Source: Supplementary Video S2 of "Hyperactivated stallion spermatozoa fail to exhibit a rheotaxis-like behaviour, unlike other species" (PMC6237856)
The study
The authors examine how stallion sperm swim against fluid flow (rheotaxis) and along walls (thigmotaxis), varying flow velocity, medium viscosity and hyperactivation, and compare them with human and ram sperm.

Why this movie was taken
It is the control for judging the movement pattern of hyperactivated sperm. It shows frozen-thawed stallion sperm not treated with the hyperactivating agent (5 mM procaine), in a static environment with no imposed flow. For this comparison, sperm were pooled from three stallions, diluted to 20 million/mL in TALP medium (0.9 cP, pH 7.4) and incubated for 15 min. Static samples were assessed in a 10 µm deep Leja chamber at 37 °C by phase contrast; that this exact clip was recorded that way is likely but not stated. Single panel, with no described fluorescent marker. No clock or scale bar is visible in the first and last frames; frame interval and pixel size are not stated.

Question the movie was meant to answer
How do frozen-thawed stallion sperm without procaine move when there is no flow, as a baseline for comparison with procaine-treated sperm?

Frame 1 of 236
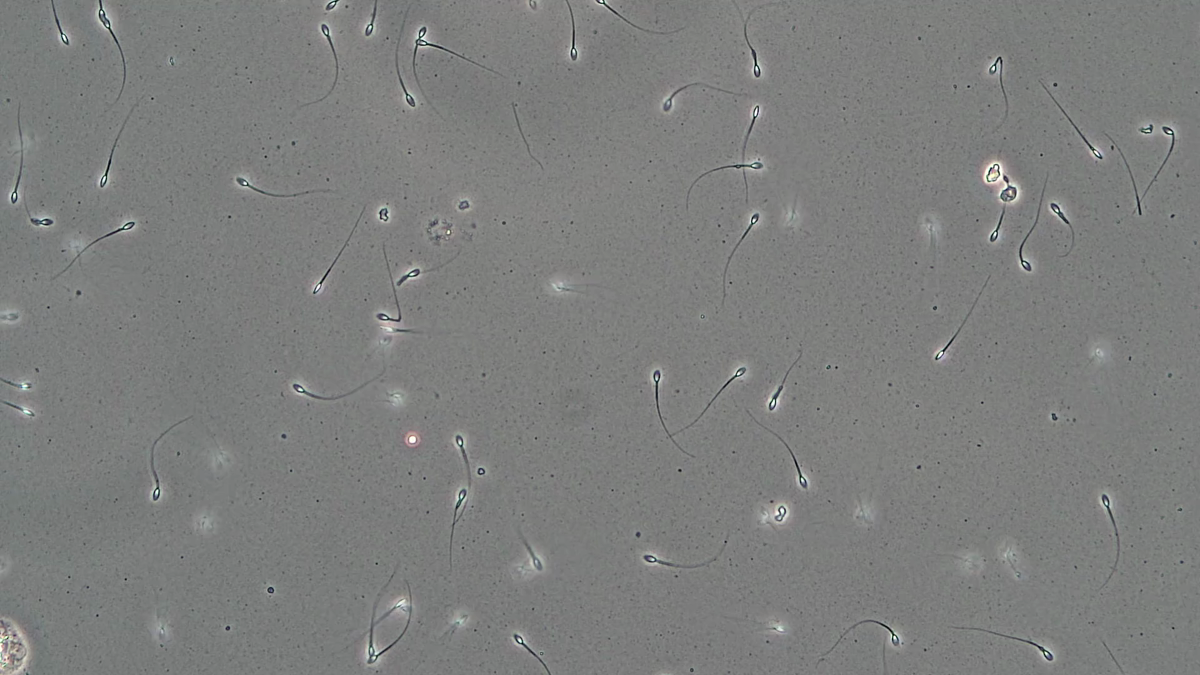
These are frozen-thawed stallion sperm in still medium, each a compact head carrying condensed DNA and the acrosome, a midpiece wrapped in mitochondria, and a long flagellum. Dynein motors slide the axoneme's microtubules using ATP, which in stallion sperm comes largely from midpiece mitochondria, and the resulting bends travel from neck to tip and push the cell head-first. Calcium sets how symmetric the beat is. In other work, procaine drives deep, lopsided bends that resemble hyperactivation, so these untreated cells provide the baseline: how they beat and travel with neither the drug nor a current to orient them.

In this frame the heads point in many directions, as expected without flow to align them. Many flagella hold shallow curves or a single smooth arc, consistent with a low-amplitude, non-hyperactivated beat, while others are nearly straight and could be either mid-stroke or immotile. A few cells are sharply folded near the neck or midpiece, possibly from damage during freezing, thawing or dilution. Blurred heads and tails show that some sperm lie at other depths or tilt out of the focal plane. A single frame cannot show who is swimming; freeze-thaw usually leaves a mixture of motile and immotile cells, which the coming frames should separate.

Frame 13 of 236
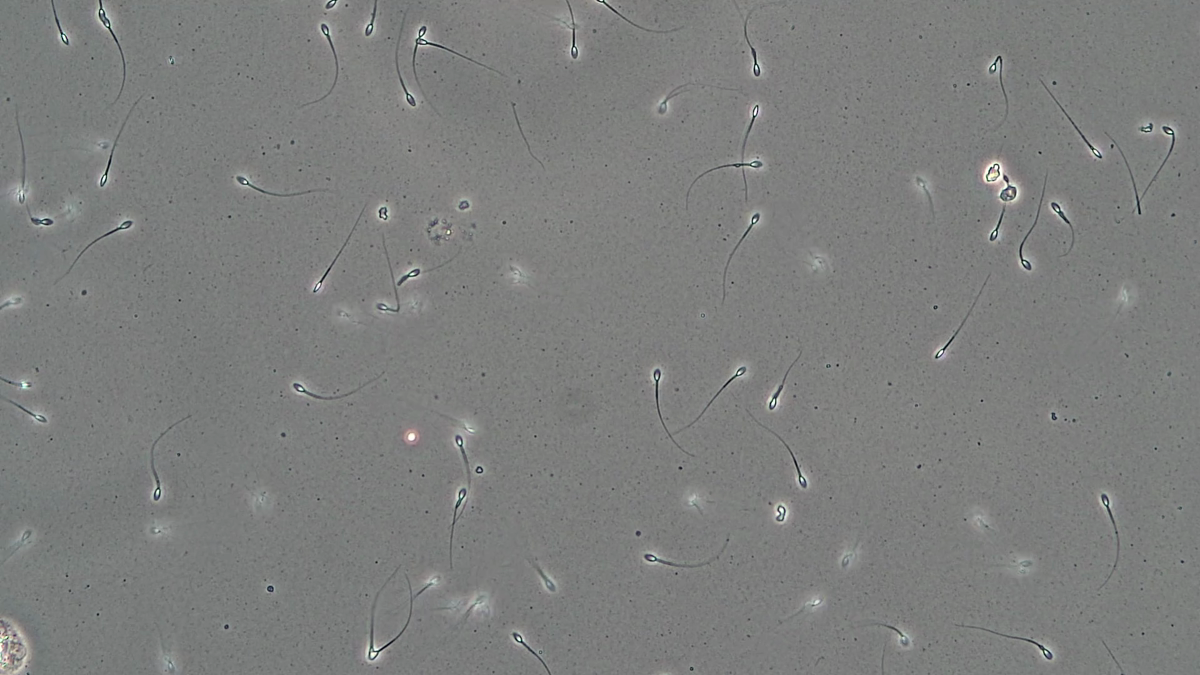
The sperm now separate into two groups. Most sharply focused cells keep head position and tail shape, so their axonemes are producing no visible bending, probably because of freeze-thaw damage to the membrane, mitochondria or ATP supply. This corrects the earlier note: many of those smooth arcs are fixed postures, not a low-amplitude beat.

The swimmers are mainly the blurred, bright cells at another depth. One in the upper middle advances head-first by about half a sperm length, and others progress steadily in different directions, which argues against bulk drift. Their tails alternate between a thin line and a splayed fan, as expected if the flagellum beats fast relative to the exposure and perhaps rolls with the cell, though the blur hides the waveform.

A few cells beat with little headway, including the hooked-tail sperm near the upper centre, whose flagellum swings while its head barely shifts; it may be tethered to the glass or weakly powered.

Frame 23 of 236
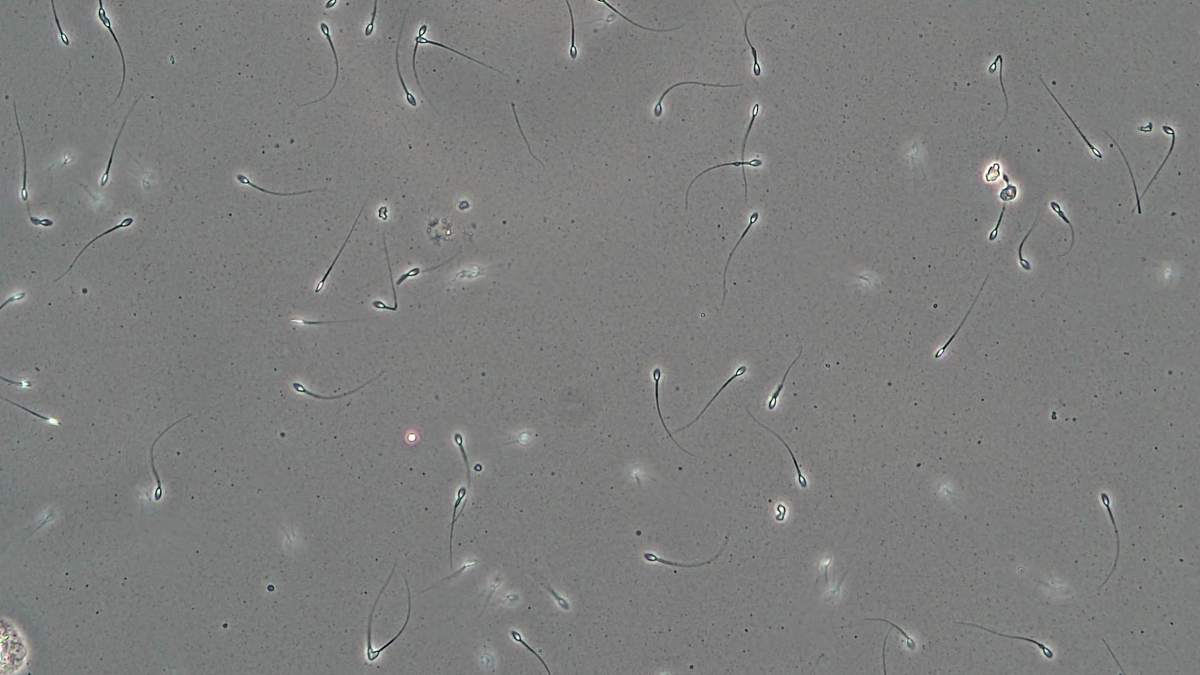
The motile sperm keep swimming progressively, and their changing outlines now give better evidence that they roll. Near the folded sperm left of centre, two swimmers head the same way while a fainter one between them and another, beside the stacked pair, swim oppositely. Each advances roughly half a sperm length along a nearly straight path, again arguing against drift.

The uppermost of these shows a splayed fan, then a narrow bright head with a thin trailing tail, then a fan again. This fits a flattened head and a mostly planar beat turning from face-on to edge-on, although focus may contribute. Rolling would average out small asymmetries in the beat, helping the cell hold a straight course, as shown in mouse sperm (PMC4354980).

Most sharply focused sperm remain immotile. The hooked-tail sperm near the upper centre changes from a blurred, swinging flagellum to one clear arc while its head edges forward by only about a twentieth of a sperm length. Its axoneme works but yields little thrust; since neighbouring immotile heads stay put, this looks more like weak propulsion than a head firmly stuck. A few others creep forward slowly, suggesting graded motility after thawing.

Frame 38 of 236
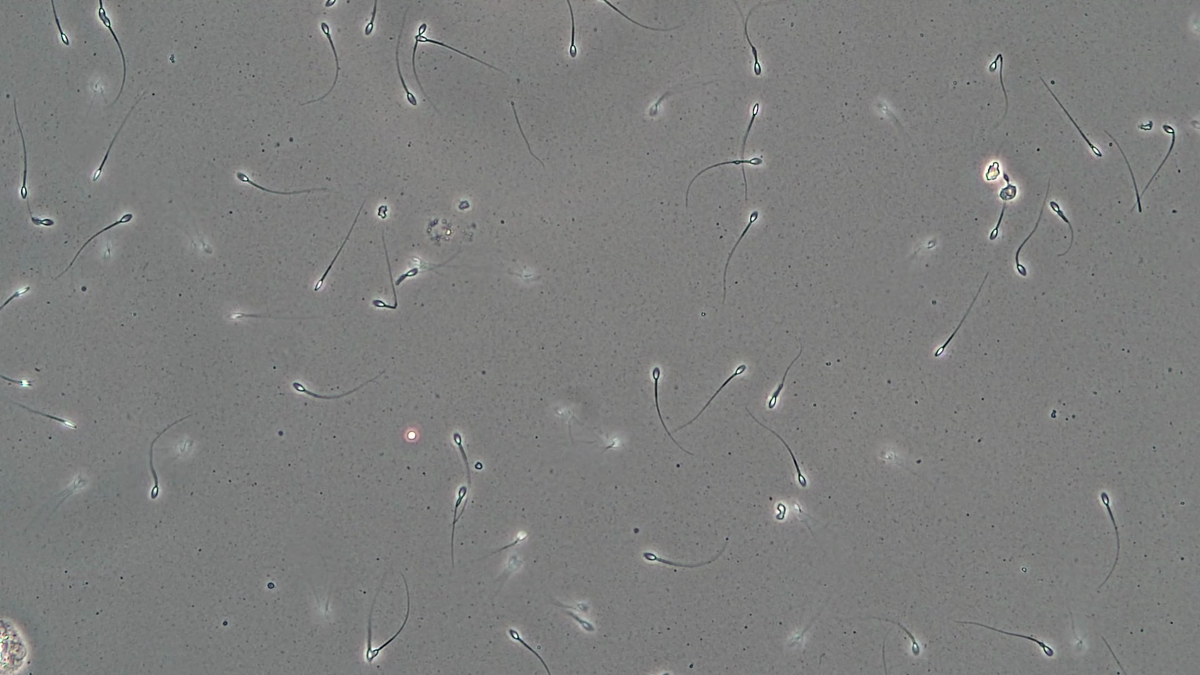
The motile sperm hold their courses when their paths cross, as expected for cells driven by their own flagella with no current to steer them. Beside the stacked pair, two meet nearly head-on, overlap briefly and separate with no obvious turn. Two more separate from an overlap by the folded sperm, one then reaching that sperm. They may be passing at different depths, so overlap need not mean contact.

Progress is uneven: the fastest of these swimmers covers almost a sperm length, while a sharper cell below the stacked pair creeps about a third as far. This supports graded motility, probably reflecting differences in ATP supply or freeze-thaw damage.

The hooked-tail sperm near the upper centre keeps its arc for most of the interval, then head and tail blur with little forward movement. Its axoneme probably beats in bouts, pausing in a bent state, although the blur could also be the cell lifting out of focus. A held arc therefore does not prove a cell is permanently immotile.

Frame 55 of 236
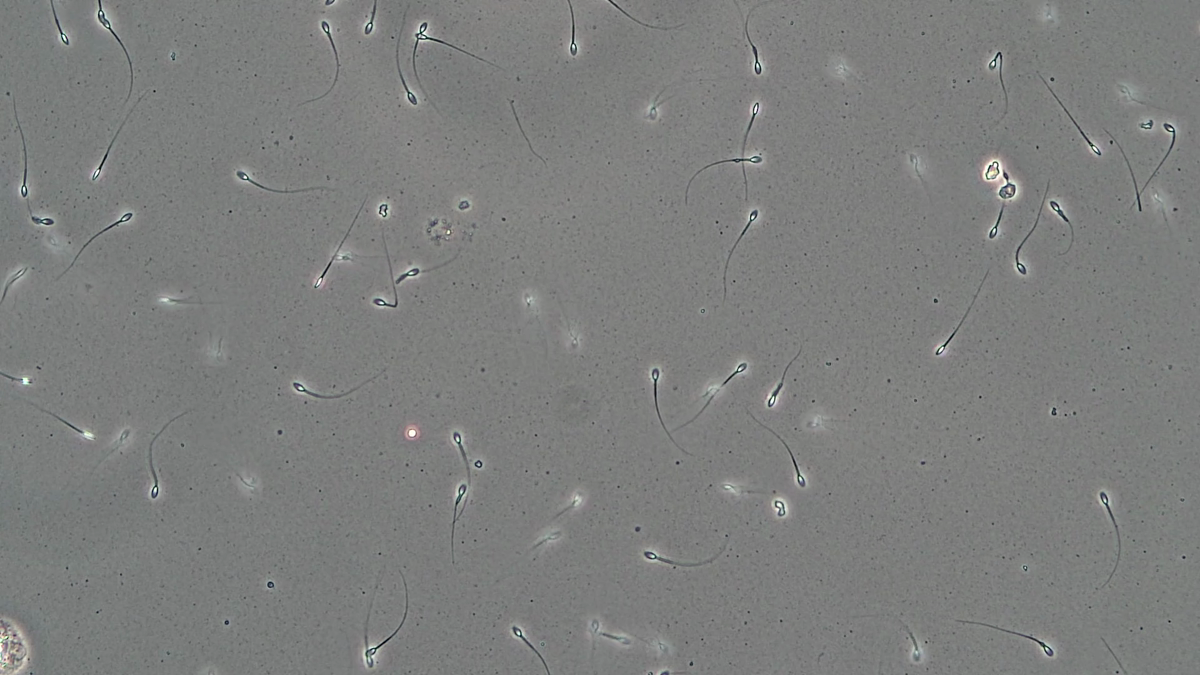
The motile sperm still swim head-first in many directions, but some now curve, so their courses are not all as straight as I suggested earlier. The tightest turn is left of the two round bodies, where one swimmer swings through about 70 degrees with nothing beside it. Above the pair with crossed tails, another veers from a sideways heading to a steeper one while a third passes it the opposite way with little turn. Its bend begins before they meet, so collision is an unlikely cause. A beat asymmetry that rolling does not average out, or drag from a nearby surface, could explain both. The sperm leaving the small looped body also levels its course, perhaps deflected by it.

Another swimmer covers about a sperm length, crosses one of the crossed tails and continues along the other; neither immotile cell visibly moves, suggesting separation in depth or weak interaction.

The hooked-tail sperm goes from blurred to a held arc and back to blurred, head nearly in place, strengthening the case for intermittent beating.

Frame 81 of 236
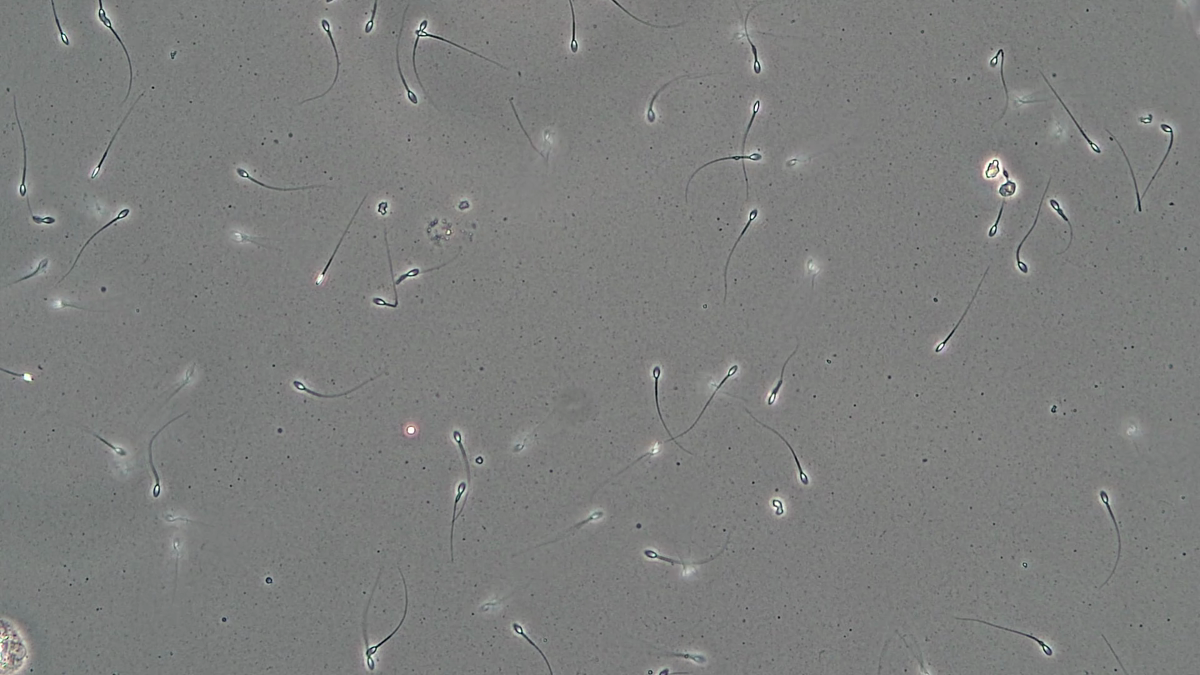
The motile sperm keep swimming with nothing to orient them, and several follow clearly curved paths. The cell that left the small looped body turns through nearly a right angle and keeps turning after moving away, so that body is unlikely to have caused its bend, as I suggested. Another, left of the crossed-tail pair, curves the opposite way. Opposite turns argue against a swirling current and fit differences in beat asymmetry between cells, or perhaps swimming along opposite chamber walls.

Others swim straighter. The cell that followed the crossed tail passes that sperm's head and covers about one and a half sperm lengths in all. Two below travel nearly in parallel, the leader gaining ground, probably by chance. At the left, a sharply focused sperm creeps only about a third of a length, consistent with graded motor output.

The hooked-tail sperm soon stops blurring and holds its arc for the rest, so its pauses can be long.

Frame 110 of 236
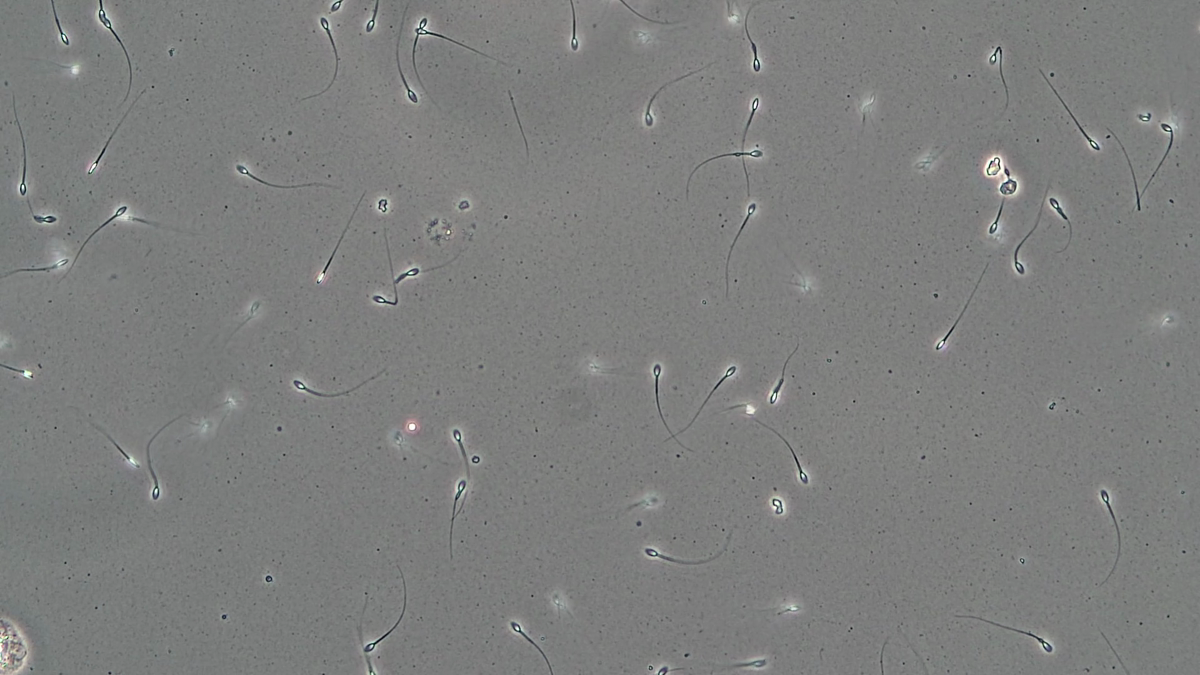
The motile sperm keep self-propelling with nothing to orient them, and several turn further than before. At the left, two swimmers travel up past an immotile sperm; one first heads sideways, then swings through well over a right angle to follow the other, which curves less but the same way. Near the crossing pair at upper centre, the sperm that was already turning sharply left of the two round bodies swings through another right angle in the opposite sense; since the start it has come round a full circle. In mouse sperm that stop rolling, the side of the head facing the glass sets whether the circle runs clockwise or anticlockwise (PMC4354980), so the same may decide the sense here.

Others stay straighter. A swimmer above the left-hand pair alternates between a splayed fan and a narrow bright line while advancing steadily, again fitting a rolling cell whose asymmetries average out. One right of centre covers nearly two sperm lengths, whereas the focused creeper at the left gains about a fifth, so motor output remains graded. Most focused sperm stay still as swimmers pass.

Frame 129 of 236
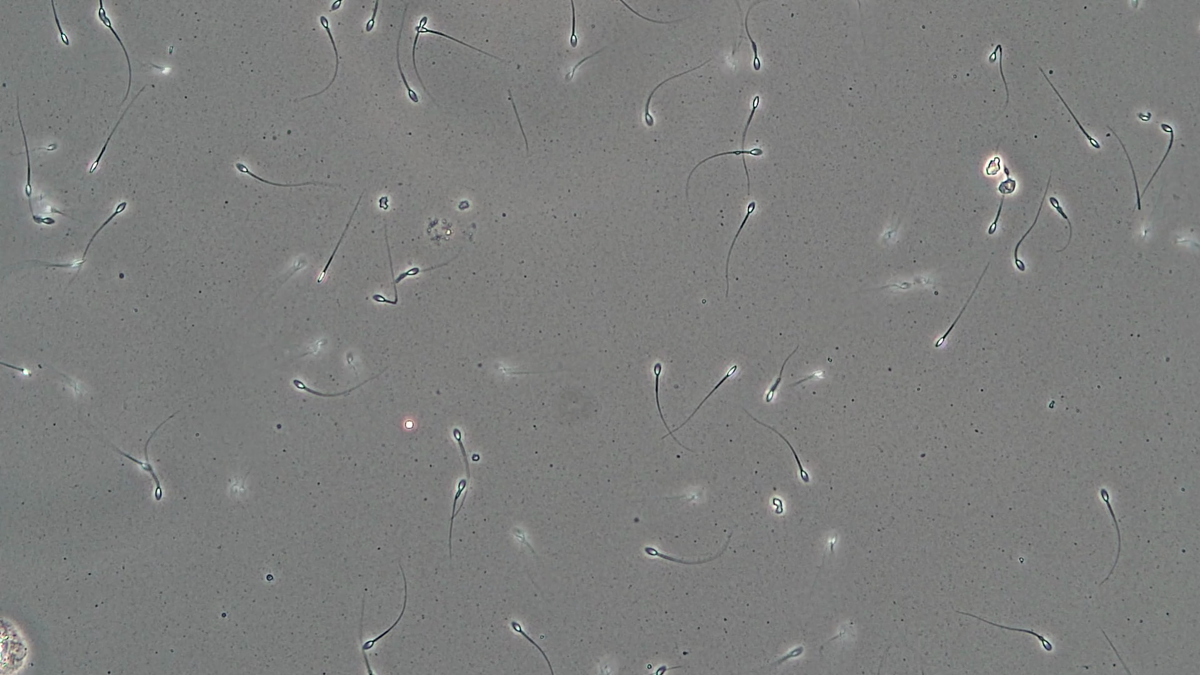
The swimming sperm keep their progressive motility, and the slow ones now show that a weak flagellum can still push on neighbours. The focused creeper at the left gains about a fifth of a sperm length, meets an immotile sperm's tail and appears to push it sideways. Below it, another slow cell reaches an immotile sperm's midpiece, and that tail becomes more bent. Both pairs lie at the same focus, so real contact is likely, unlike many earlier crossings. Farther left, an immotile sperm blurs and its head shifts slightly as a swimmer passes, probably from contact or the swimmer's flow.

Faster cells cover roughly three-fifths to one length, several almost straight. Two left of the stacked pair turn instead, one from sideways to upward and the other from sideways to downward, both in the same rotational sense. Others in the field turn the opposite way, including the cell that earlier left the small looped body, which now climbs below and to the right of it. So the sperm share no single handedness; each seems to keep its own.

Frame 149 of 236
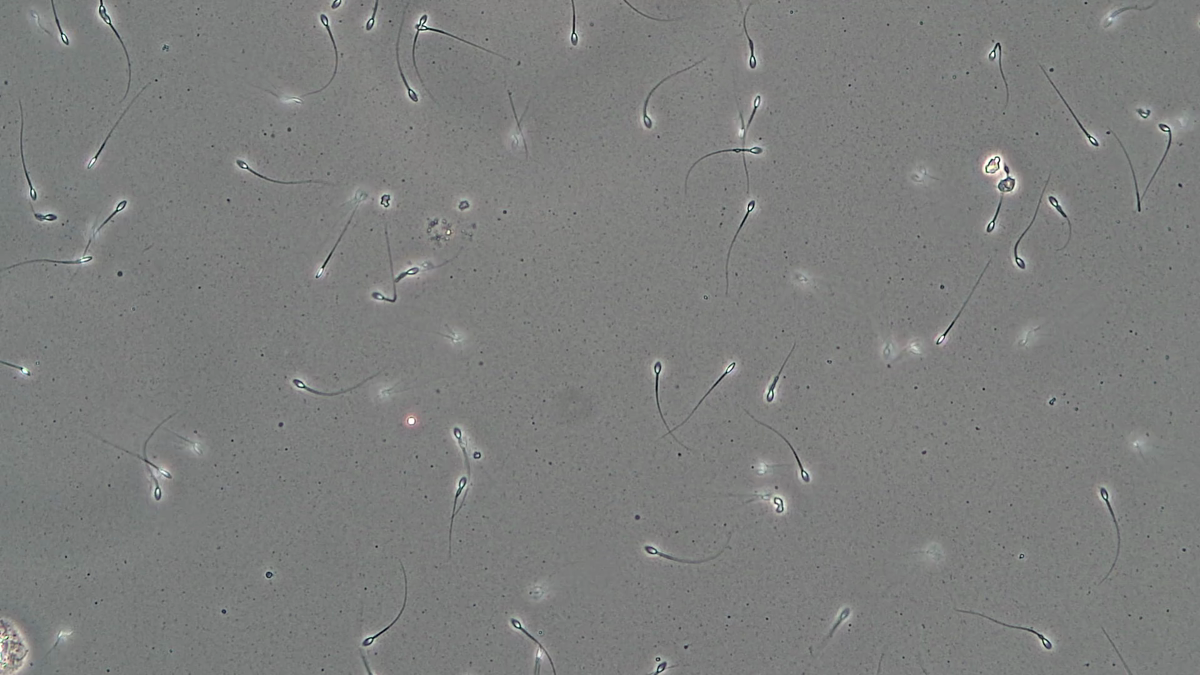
The swimmers continue to self-propel on independent courses, and one shows how far a steady curve can carry it. The sperm that left the small looped body many frames ago climbs past an immotile head and returns to the body's side, heading the way it left: it has swum a complete circle about one and a half sperm lengths wide. A lasting asymmetry of its own beat, not a push from that body, best explains this.

Neighbours again turn in opposite senses. Below the two round bodies at the right, two overlapping sperm separate: one swims up and bends one way, while the other heads sideways and arcs gently the opposite way. A third crosses the second and continues almost straight, as expected if they pass at different depths. Another swimmer, near the top left, covers more than a sperm length almost straight. Cells heading in different directions all take longer steps near the end of the interval, suggesting skipped recording time rather than synchronised acceleration.

At the left, the creeper's tail sharpens into a shallow arc and its head barely advances, so its axoneme has probably paused. The slow cell below pushes its head past the immotile sperm's midpiece, showing that weak thrust can still overcome an obstacle.

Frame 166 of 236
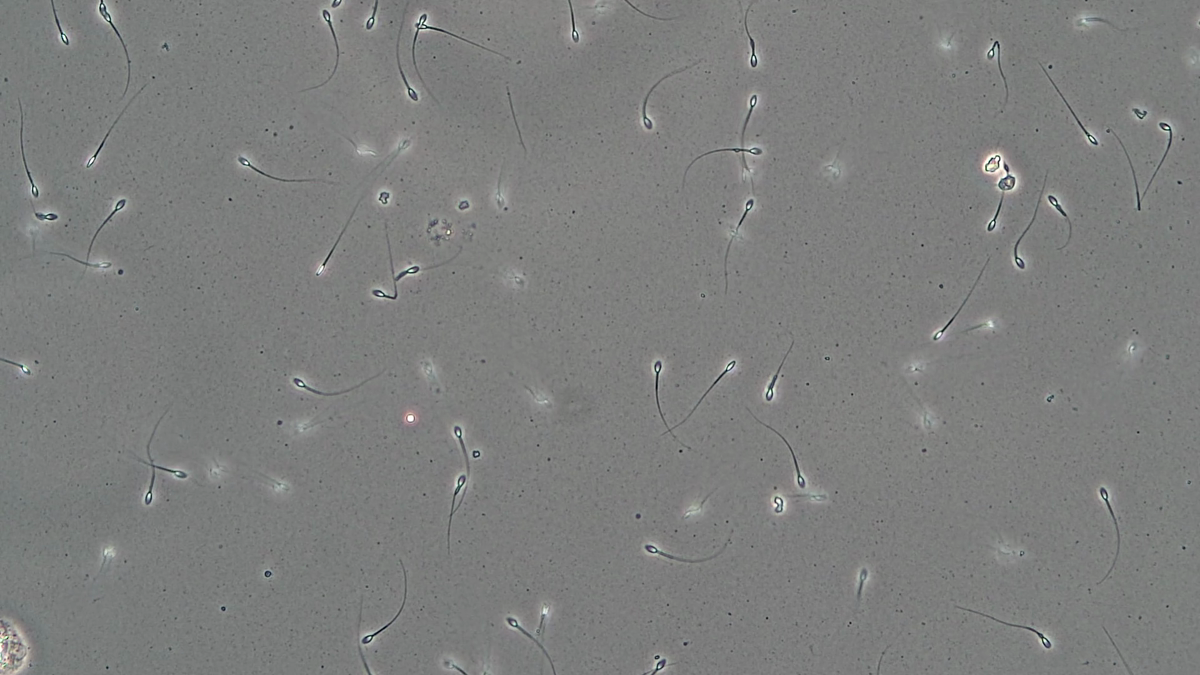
The swimmers keep crossing other cells without losing course, so their propulsion usually outlasts encounters. Below the two round bodies, one sperm passes over an immotile sperm's head and keeps going, while another crosses close by in the opposite direction, covering about one body length almost straight. A third clears the small looped body, which stays put. Separation in depth would explain most of this.

Curvature still varies between cells. Left of the round bodies, a swimmer arcs from up-left through level to down-left, while the sperm that has just circled back to the looped body starts a second lap, turning about 60 degrees in the same sense as before. Both turn away from obvious contact, favouring an asymmetric beat over deflection.

At the left, the creeper advances again, by about a fifth of a sperm length, with its tail in a new shape. This supports a pause rather than loss of motility. The slow cell below also gains ground, and the immotile sperm it crosses swings to a more upright posture, probably levered by contact.

